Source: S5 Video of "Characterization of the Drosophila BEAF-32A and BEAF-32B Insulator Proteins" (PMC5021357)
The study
The authors characterise BEAF, a Drosophila DNA-binding insulator protein made in two forms, 32A and 32B, from one gene. They map how BEAF subunits interact, test deletion mutants in flies, and film fluorescently tagged BEAF in living embryos.

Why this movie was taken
It is an additional example of 32B in a living syncytial embryo, the early stage when nuclei cycle rapidly between S and M phases before cells form. The only marker is 32B fused to the red fluorescent protein mRFP (red), expressed from endogenous BEAF promoter sequences; no separate DNA or spindle marker is shown. The paper's figure embryos also carry a wild-type BEAF gene; this is probably true here but is not stated for this movie. Single panel, confocal microscope, 40x oil lens. The printed clock runs from 0 to 2180 over 110 frames, which fits one frame every 20 s (about 36 min). No scale bar is given.

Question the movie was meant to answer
Where is 32B in the embryo at each stage of the nuclear division cycle, and does its distribution change over time?

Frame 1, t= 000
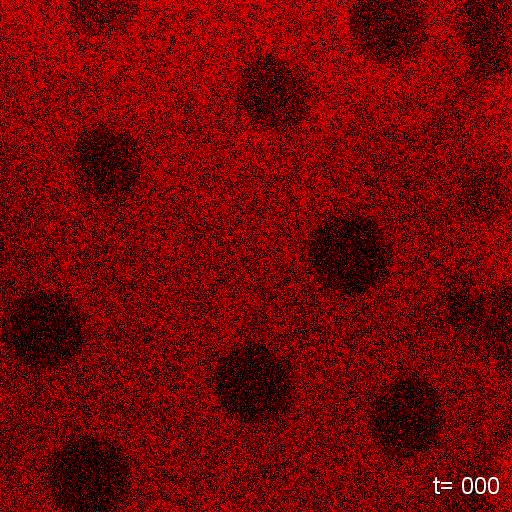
The subject is a Drosophila syncytial embryo, in which nuclei share one cytoplasm and divide in near synchrony, alternating S phase and mitosis with almost no gap phases. A maternal stockpile of protein supports these cycles while transcription is largely quiet. 32B binds DNA through an N-terminal BED finger and pairs with other BEAF subunits through its C-terminal region. It must enter nuclei to reach its sites, and whether any of it stays with the chromosomes through mitosis bears on whether it could mark chromatin for the next cycle. With 32B-mRFP as the only marker, the movie asks where the protein goes at each stage.

At present, most 32B is in the shared cytoplasm, filling it diffusely. The widely spaced, round, 32B-poor bodies are probably interphase nuclei, since their similar size, smooth outlines and regular spacing suit an early syncytial cycle before nuclei crowd together. Fainter ones probably lie partly outside the focal plane. None contains resolvable 32B foci or chromosome-like signal, and no spindle shape is visible. If they are nuclei, import or retention of 32B is low at this stage. Yolk or lipid bodies would also exclude the protein, so coordinated filling or division will be the test.

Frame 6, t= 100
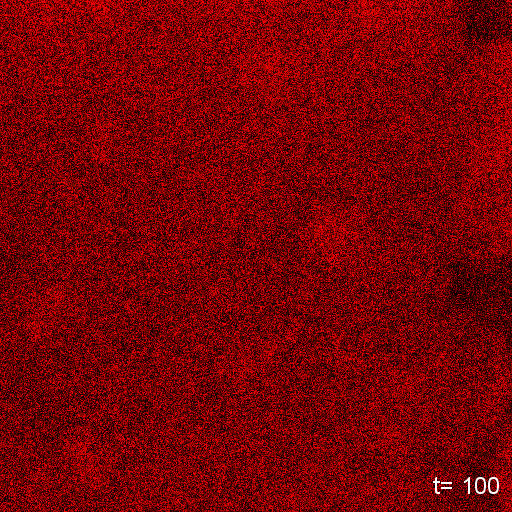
The nuclei most probably enter mitosis in this interval: their envelopes become permeable, so cytoplasmic 32B floods in. Up to t= 040 they stay mostly 32B-poor and several swell slightly, as replicating nuclei do. By t= 060 the ones nearest one end of the field have begun to fill, from about 40% to 50–60% of the cytoplasmic level; by t= 080 most have nearly equalised while two lag at about 70%, and by t= 100 all have. Such near-synchronous filling strongly supports the earlier identification as nuclei, and the 20–40 s stagger hints at a mitotic wave, although depth may add to it. The two irregular bodies at the edge of the field stay dark, so they may be yolk or late nuclei.

The speed fits loss of a barrier, as in other fly syncytial embryos, where envelopes open first near the spindle poles. A sudden burst of import is the alternative, and without an envelope marker it is not excluded. At t= 100, faint, fuzzy 32B-rich patches sit where nuclei were. These could be protein accumulating in the forming spindle region or weakly held on chromosomes; no chromosome shape is resolved, so mitotic chromatin binding remains undecided.

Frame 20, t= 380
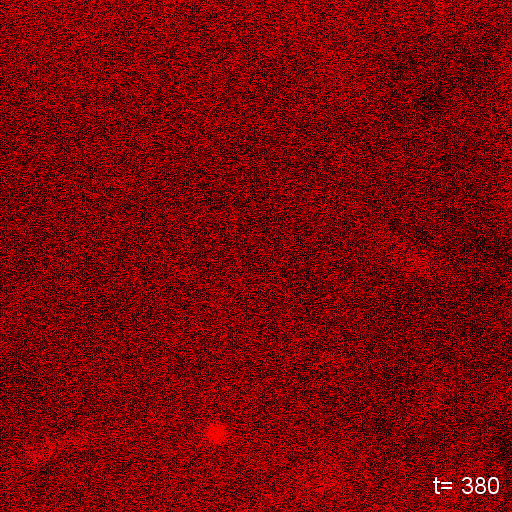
The nuclei now go through mitosis, and 32B gathers in their spindle regions. By t= 120 each clearly visible former nuclear site holds about a fifth more 32B than the cytoplasm, so the protein has passed simple equalisation. By t= 180 these zones are elongated and tapered, nearly twice as long as wide, as mitotic spindles are, and they hold that shape until about t= 300. By t= 340 several have drawn out into thin streaks, probably anaphase to telophase as the spindles lengthen, while others lag by about 20 s; by t= 380 only faint remnants persist, as expected when spindles disassemble.

This strengthens the mitotic reading over a burst of interphase import. No metaphase plate or pair of separating chromosome masses stands out, so most of this 32B is probably not on chromosomes, although weak binding could be hidden. It may associate with spindle components or simply be retained there; in fly embryos the spindle region also concentrates some soluble proteins. Daughter nuclei are not yet resolved.

The dark body at the edge persisted without filling through t= 280, so yolk is likelier than a late nucleus. The compact bright spot at t= 360 to 380 is unidentified, possibly an aggregate.

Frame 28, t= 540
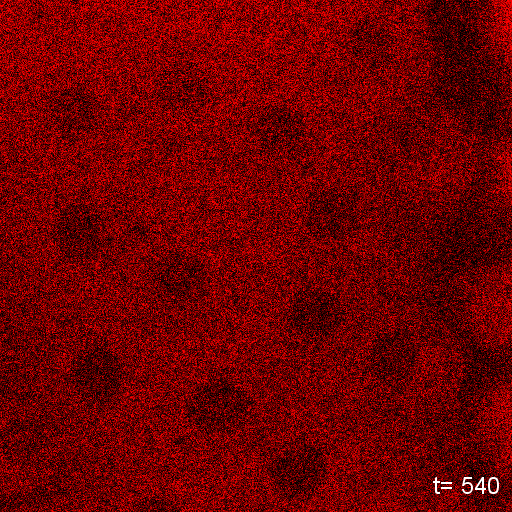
The daughter nuclei now most probably enter the next interphase, rebuilding envelopes that once again keep most 32B out. The last spindle-region 32B fades after t= 400 and none stands out by t= 440 to 460, so the protein has dispersed into the shared cytoplasm. Faint 32B-poor patches emerge at about t= 480, and by t= 520 to 540 around a dozen spaced, rounded nuclei are distinct. They probably grow by importing other proteins while 32B import or retention stays low.

Seeing exclusion return after the spindle phase supports the cycle reading. It also argues against much 32B being carried on chromosomes into the new nuclei, although a small bound fraction could be hidden. Sister pairs were not followed, and some nuclei may have drifted into focus.

The large, irregular 32B-poor areas spreading in at the edge are probably yolk-rich cytoplasm shifting into the plane. The bright spot weakens at t= 400 and is gone by t= 440, by dispersal or movement out of focus.

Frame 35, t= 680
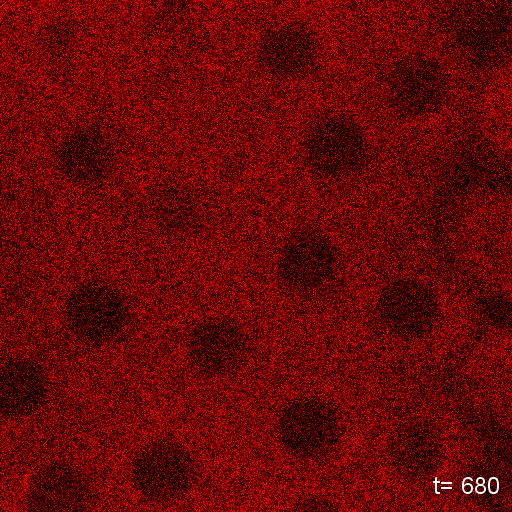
The new nuclei settle into interphase, probably S phase, as enclosed compartments that still exclude most 32B. Individual nuclei can be followed throughout: their blurred, shallow patches become rounder, about a tenth wider and more 32B-poor, with clearer borders by t= 640. Swelling by import of other proteins would explain this, since fly syncytial nuclei are known to grow as they replicate. Sealed envelopes would keep 32B from filling them, so about 200 s after they reappeared, low 32B import or weak retention remains the simplest reading.

No 32B foci appear inside, so any chromatin-bound pool is too small to see here. Maternal stores evidently do not force the protein into nuclei at this cycle.

The nuclear array travels the same way by one to one and a half nuclear diameters, but unevenly: nuclei at the leading side move nearly twice as far as those beside the yolk-like region. The array is therefore being stretched, which whole-embryo drift alone cannot do, so flow or mechanical rearrangement of the shared cytoplasm contributes. Some nuclei fade on one side while others sharpen nearer the yolk-like region, so a change in focal depth probably contributes to the deeper exclusion.

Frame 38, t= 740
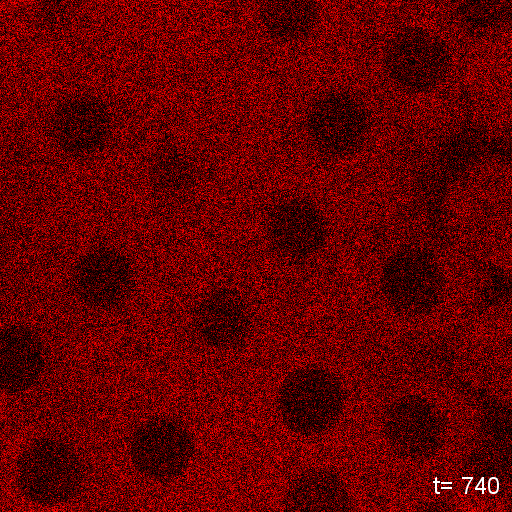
The nuclei remain in interphase, probably still replicating, and their envelopes keep most 32B in the cytoplasm. None starts to fill, about 260 s after exclusion reappeared, and no 32B foci form inside. Several become slightly larger and cleaner-edged, most clearly near the yolk-like region and along the advancing side of the array. Continued swelling by import of other proteins would explain this, although nuclei moving into better focus could add to it.

The shared cytoplasm is probably still deforming, because the nuclei all travel the same way but not as a rigid sheet: those in the middle move farther, and two central neighbours steadily draw closer together. Drift of the whole embryo alone would keep their spacing. Large flows driven by contraction of the cortex are known mainly from cycles 4–6 and become much smaller once nuclei are spread [PMC10645513]. In later cycles nuclei also move to new resting positions after anaphase, for up to about half the next interphase [PMC3813724], which would suit this slow shift; neither cause is labelled here. The yolk-like region shifts too, as expected if deformation or added embryo drift carries it along.

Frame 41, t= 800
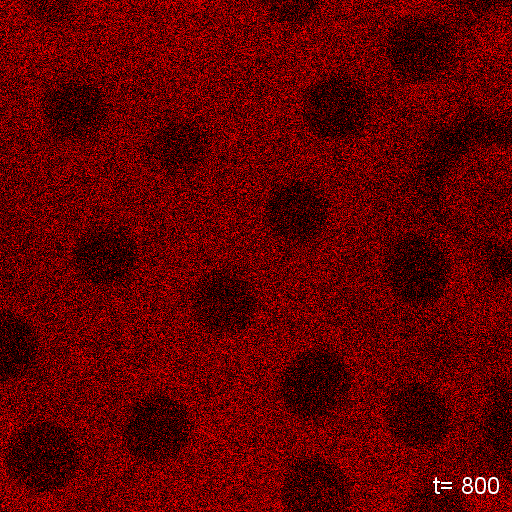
The nuclei remain in interphase, still keeping most 32B in the cytoplasm about 320 s after exclusion reappeared, with no filling and no 32B foci inside. The central nuclei and a shallow neighbour now look larger, rounder and more 32B-poor, approaching the others. The shallow one deepens steadily from about t= 760 to 800, while already distinct nuclei change less. That mismatch suggests nuclei shifting into the focal plane rather than new loss of 32B, although some swelling may continue.

The whole array keeps travelling the same way, at roughly two thirds of its earlier speed, and the two central neighbours now nearly hold their spacing while some nuclei toward opposite sides move slightly apart. Cytoplasmic deformation is probably easing or changing pattern, with embryo drift possibly added.

About 700 s have passed since 32B last flooded in. Fly syncytial cycles 10–12 typically last about 8–12 min near 25 °C, so the next mitotic entry may be near, but this embryo's cycle and temperature are unknown.

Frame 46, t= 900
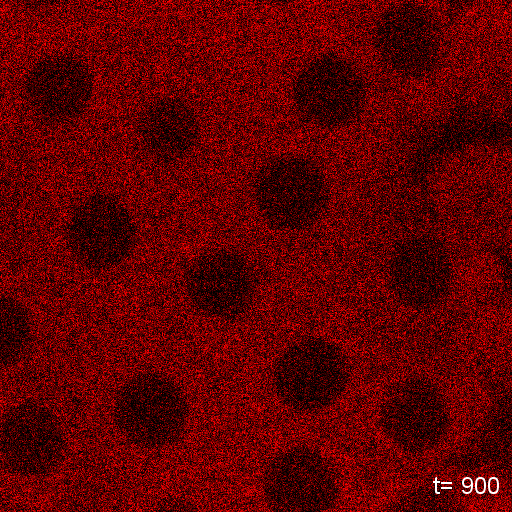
The nuclei remain in interphase and are probably still swelling as they import other proteins, while keeping most 32B out. Several already sharply bounded nuclei, including the upper central ones, become modestly wider, which a focus shift alone explains less well. The shallow nucleus also becomes more 32B-poor, but it may still be coming into focus. No nucleus fills and no 32B foci appear.

The cytoplasm now deforms more clearly: nuclei far from the yolk-like region keep travelling, while two beside it barely move, so spacing across the array widens. That favours flow over whole-embryo drift. One nucleus there looks fainter and narrower, but its neighbours do not follow, so a change of plane is likelier than mitotic entry.

Roughly 800 s have passed since the last flooding, already beyond the usual 8–12 min for cycles 10–12. A cool or slowed embryo, or a later cycle, could explain this; the wide nuclear spacing makes a very late cycle less likely.

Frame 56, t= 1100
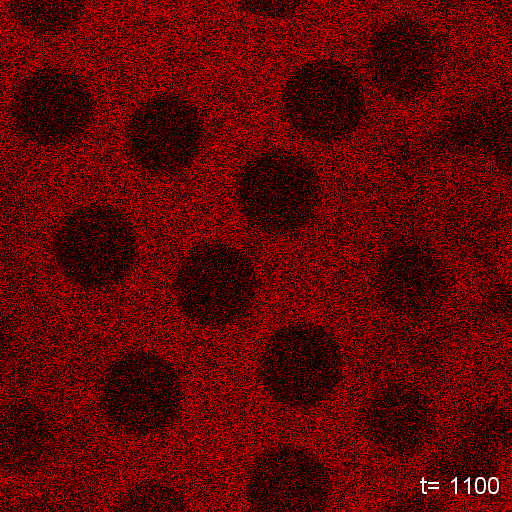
The nuclei continue through a long interphase, most probably swelling as they import other proteins, while their intact envelopes still keep most 32B in the cytoplasm. Even those already sharply bounded at t= 900 widen gradually, by about 15–20% in diameter by t= 1100, and stay smooth and round. The shallow nucleus grows most, by about a third, and gradually becomes as 32B-poor as the others, probably partly by coming into focus. Two nuclei beside the yolk-like region hardly grow and become slightly fainter for part of the interval without any spindle-region 32B, so a change of plane is likelier than mitotic entry.

Nuclei at the two ends of the array move toward each other while the middle ones shift little. The cytoplasm is therefore probably compressing the array rather than spreading it, as before. Growth despite closer spacing also rules out a simple change in magnification.

About 1000 s after the last flooding, mitosis has not restarted. A slow or cool embryo, or a late cycle, remains possible; without a scale bar, spacing cannot settle it.

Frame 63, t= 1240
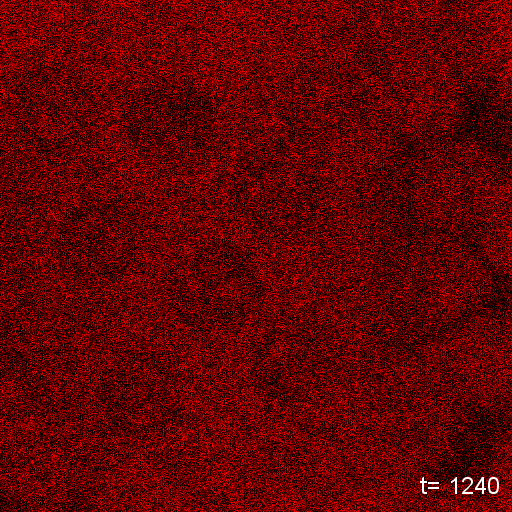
The nuclei most probably re-enter mitosis at the end of this interval, as their envelopes become permeable again and 32B flows in from the cytoplasm. Until t= 1200 they stay sharply bounded and 32B-poor, swelling only slightly; by t= 1220 all are partly filled, and by t= 1240 only faint traces remain. The cytoplasm also looks a little dimmer, as expected if existing protein spreads into the nuclear volume. No spindle-region enrichment or chromosome-like 32B is clear yet over most of the field, and the yolk-like regions stay dark, which supports their being non-nuclear.

Nuclei at opposite ends of the field fill ahead of central ones, which still hold some contrast at t= 1220. Mitotic waves are known to sweep fly embryos from the poles, but unequal depth could contribute.

The two floodings are about 1140 s, or 19 min, apart. Cycle 13 near 25 °C would be that long, but the last mitosis kept 32B unexcluded for about 7 min, against reported envelope-open times of 3 min in cycles 10–12 and 5 min in cycle 13 [PMC3813724]. The whole clock therefore looks slow. Nuclei are spaced much as in the second-last interphase before a long, cellularising one in a companion embryo of the same study, so cycle 12 in a cool or slowed embryo is the likelier reading, provided the magnifications match.

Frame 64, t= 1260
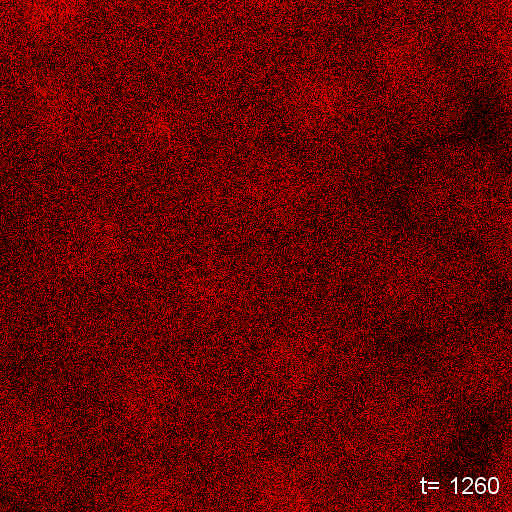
The nuclei pass from simple equalisation to net accumulation of 32B, repeating the step seen in the first mitosis. The faint 32B-poor traces of t= 1240 have become small, fuzzy patches 10–30% richer in 32B than the surrounding cytoplasm, about 40 s after filling was first seen. They sit within the former nuclei and are still less than half as broad, so accumulation probably starts near the middle. Diffusion through opened envelopes can only equalise a freely mobile protein, so something at these sites must now retain it, probably the forming spindle region. Weak chromosome binding or a burst of import could also contribute.

The patches have no tapered spindle outline yet, and no condensed chromosomes stand out, which fits prophase to prometaphase. One nucleus has a small, brighter margin, too close to the noise to assign to a spindle pole or chromatin.

Several nuclei toward the ends of the field are already more enriched than the central ones, matching the earlier order of filling. This modestly supports a mitotic wave, though unequal depth remains possible. The yolk-like regions stay 32B-poor.

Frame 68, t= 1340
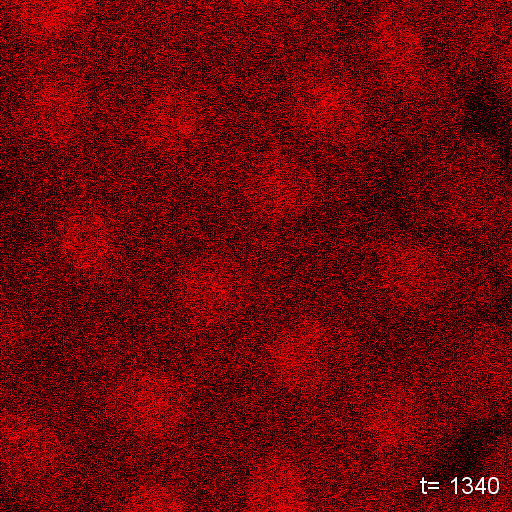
The dividing nuclei keep drawing 32B into their forming spindle regions, probably as they move through prometaphase toward metaphase. Enrichment rises quickly by t= 1280, strengthens to about 1.4 times the cytoplasm by t= 1320 and then changes little. The cytoplasm between falls only about 5% from its interphase level, so existing protein is probably redistributed rather than newly made, with much of it drawn from cytoplasm outside the focal plane.

Each 32B-rich zone is rounded to slightly oval and about two thirds as broad as the nucleus it replaced. Condensed chromosomes should occupy a smaller, denser volume, so most 32B is probably retained throughout the spindle region. In other fly embryos, membranes of the endoplasmic reticulum thicken around the spindle [PMC4331435] and could help confine soluble proteins there, which would explain this without specific binding. A small chromosomal pool could still be hidden. One nucleus near the yolk-like region has begun to lengthen and taper, but most lack a clear spindle outline.

The central nuclei have largely caught up, so their earlier lag was brief, fitting a mitotic wave. Those on the yolk side remain fainter, probably because they lie deeper.

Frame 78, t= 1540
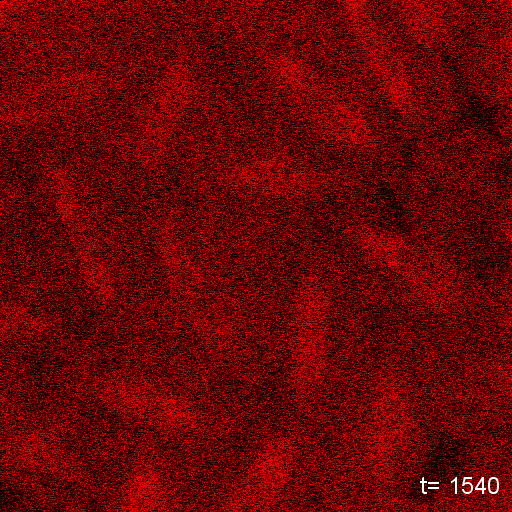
The spindles assemble, pause and then elongate, so the nuclei most probably pass through metaphase into anaphase or early telophase. By t= 1380 to 1400 many rounded 32B-rich zones become oval to tapered, as bipolar spindles do, and their shapes then change little until about t= 1480, consistent with a metaphase hold. By t= 1500 the leading ones are narrowing, and 40 s later most are longer and thinner, typically 15–35% longer than during the hold. Anaphase spindle elongation explains this fast step better than drift, because each streak lengthens along its own axis.

32B contrast falls as the spindles stretch, probably because protein escapes into the cytoplasm. A few streaks begin to show richer ends and a slightly weaker middle. 32B could be leaving the midzone, remaining near the spindle poles or weakly associating with separating chromosomes; without a DNA marker these cannot be distinguished.

Thin streaks appear about 320 s after filling began, against roughly 280 s in the first mitosis, so this division is similar or slightly slower.

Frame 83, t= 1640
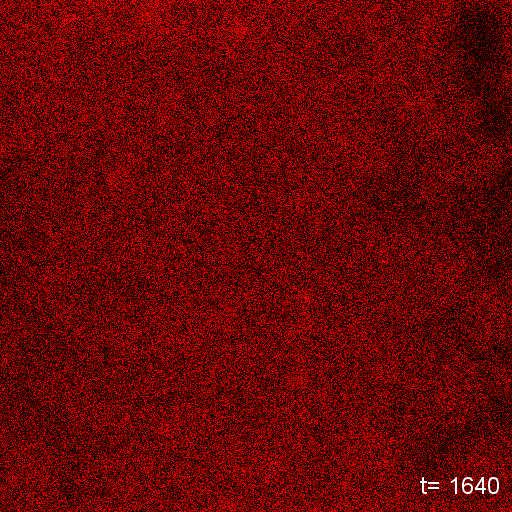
The nuclei most probably finish anaphase and telophase here, and their spindles give up the last concentrated 32B to the shared cytoplasm. The 32B-rich streaks thin and some lengthen further by t= 1560 to 1600, reaching about one and a half times their metaphase length, as expected of elongating late spindles. Their middles then weaken in several, leaving small richer patches at the ends until about t= 1600, although one stays a continuous, bowed thread. By t= 1620 only traces persist, and by t= 1640 the cytoplasm is nearly uniform, so release and mixing of existing protein explain the loss better than destruction.

The end patches could lie near spindle poles or on separating chromosomes. Either way they are brief: no compact 32B-rich daughter nuclei follow, which argues against much 32B staying bound through mitotic exit.

Daughter nuclei are not yet visible as 32B-poor bodies, so exclusion has probably not built up. Dispersal comes about 420 s after filling, against roughly 380 s before, supporting a slightly slower mitosis.

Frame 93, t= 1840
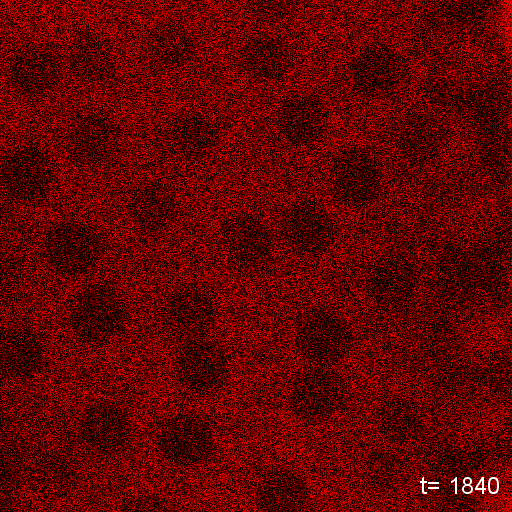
The daughter nuclei most probably enter a new interphase, rebuilding envelopes and again keeping most 32B in the shared cytoplasm. Faint 32B-poor patches appear by about t= 1700, become distinct small bodies by t= 1740, and grow wider, rounder and deeper by t= 1840. Swelling by import of other proteins, with little import or retention of 32B, explains this as it did after the first mitosis. No 32B foci or compact 32B-rich bodies form, which again argues against much chromosome-bound carry-over.

About two dozen nuclei are now visible, against roughly a dozen early in the previous interphase. That supports a completed doubling, although flow and focus may add some. Several lie in close pairs, possibly sisters, but their lineage could not be followed. The array travels in one direction from t= 1740, probably carried by cytoplasmic flow or embryo drift.

Exclusion returns about 480 s after filling, against roughly 420 s before. The nuclei are now spaced much as in the last interphase before a long, cellularising one in a companion embryo of the same study. This is therefore more probably cycle 13, with another syncytial mitosis to come, than cycle 14.

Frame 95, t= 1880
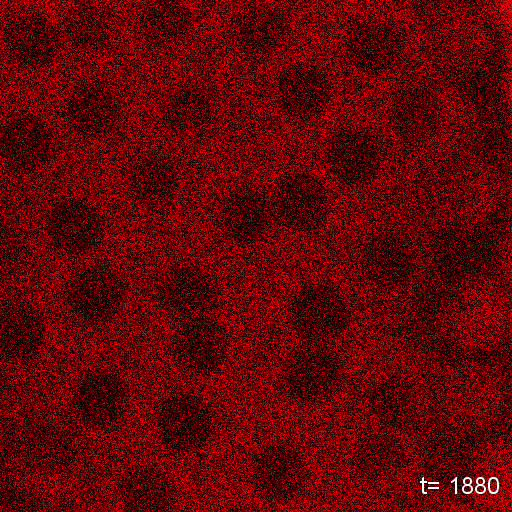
The nuclei settle further into the new interphase, their envelopes still keeping most 32B in the cytoplasm about 180 s after exclusion returned. Many become slightly rounder and cleaner-edged, including several toward the leading side and in the middle of the array. Continued import of other proteins would explain this, but the gain over 40 s is small and a focus shift could add to it. No 32B foci appear inside, so this cycle has not yet brought visible nuclear accumulation.

The clearer change is motion: all the nuclei travel the same way, those at the leading side moving noticeably farther than many at the rear, while the yolk-like region shifts less. Whole-embryo drift alone would move everything equally, so the array is probably being stretched along its direction of travel, just as it was after the first mitosis. In fly embryos, nuclei are known to shift toward new resting positions after anaphase, over up to half of the next interphase [PMC3813724]. The close pairs keep nearly their spacing because neighbours are carried together, which does not show that they are sisters.

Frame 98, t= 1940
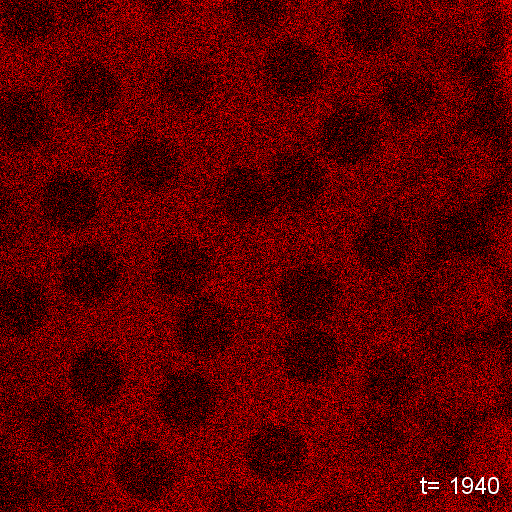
The nuclei keep swelling in early interphase, probably by importing other proteins, while their envelopes still hold most 32B in the cytoplasm about 240 s after exclusion returned. Several, especially toward the trailing side and middle of the array, become rounder, wider and cleaner-edged, and a few faint ones become distinct. The two close central neighbours and another close pair now nearly touch, although their centres have moved together only slightly, so growth probably accounts for part of the narrowed gaps. Faint nuclei sharpening could also reflect a focus shift. No 32B foci rise above the noise, so the new cycle still shows no visible nuclear accumulation.

The array continues in the same direction, but leading and trailing nuclei now travel similar distances, and the yolk-like region moves with them, only slightly less. The earlier stretching has therefore eased. Broad cytoplasmic flow or drift of the whole embryo could explain this nearly uniform motion, which separates the two less clearly than before.

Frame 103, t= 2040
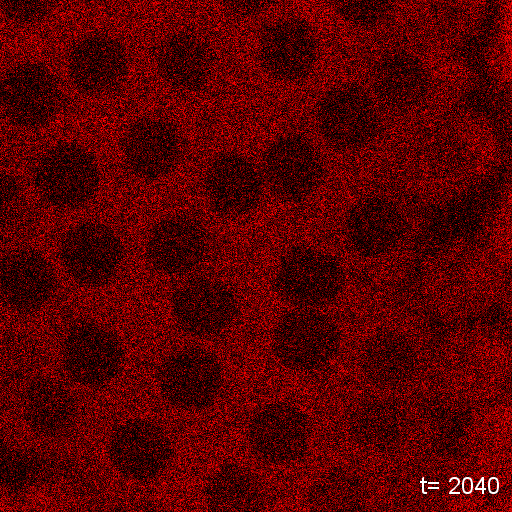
The nuclei continue to swell through interphase, most probably by importing other proteins, while their envelopes keep most 32B out about 340 s after exclusion returned. Many already distinct nuclei widen by about 5–10% and stay smooth and round; growth this small could include some change of focus. No filling or 32B foci appear. Their depth of exclusion matches that of equally large nuclei in the previous interphase, so 32B has not begun to accumulate. If this is cycle 13, as the spacing suggests, the broad genome activation of cycle 14 has not yet come; the cycle's identity remains unproven.

The array keeps travelling the same way, but motion is uneven again: nuclei farthest from the yolk-like region move more than the close central neighbours, some by half as much again. Cytoplasmic deformation therefore contributes, with embryo drift possibly added. Those two neighbours separate slightly, while the other close pair stays almost touching as its members grow. Some nuclei beside the yolk-like region remain faint, probably because they lie deeper.

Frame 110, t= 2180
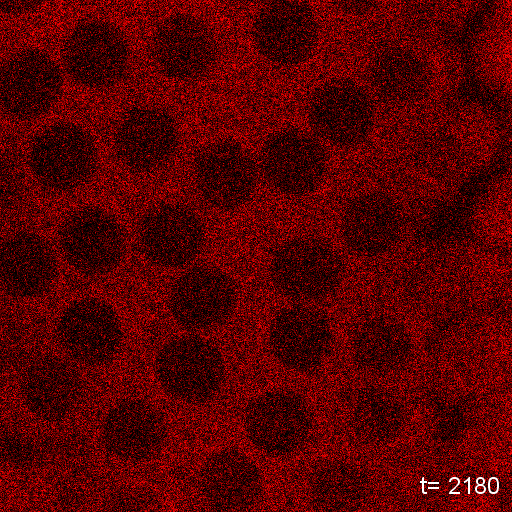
The nuclei remain in interphase, probably still swelling by import of other proteins, and keep most 32B in the cytoplasm about 480 s after exclusion returned. Many widen slightly and stay smooth and round. The close pair that had nearly touched and the two central neighbours both draw a little apart, so none of these pairs is merging. One nucleus beside the yolk-like region fades while others nearby sharpen, suggesting small shifts in depth. The array still travels the same way, but more slowly, and nuclei nearest that region barely move, so uneven deformation of the cytoplasm continues.

No filling or 32B foci appear by the last frame: nuclei hold about 55% of the surrounding signal, unchanged since t= 2040. In a companion embryo of the same study, at similar nuclear crowding, 32B exclusion faded only about 300 to 700 s after it returned and before the next mitosis, while the 32A form was still excluded. This recording may therefore stop just before a change in 32B import.

Across two mitoses, 32B repeats the same course: cytoplasmic in interphase, gathered in the spindle region during division, then dispersed. That points to cell-cycle control of its location, without visible build-up in nuclei, although a small chromatin-bound pool remains possible.

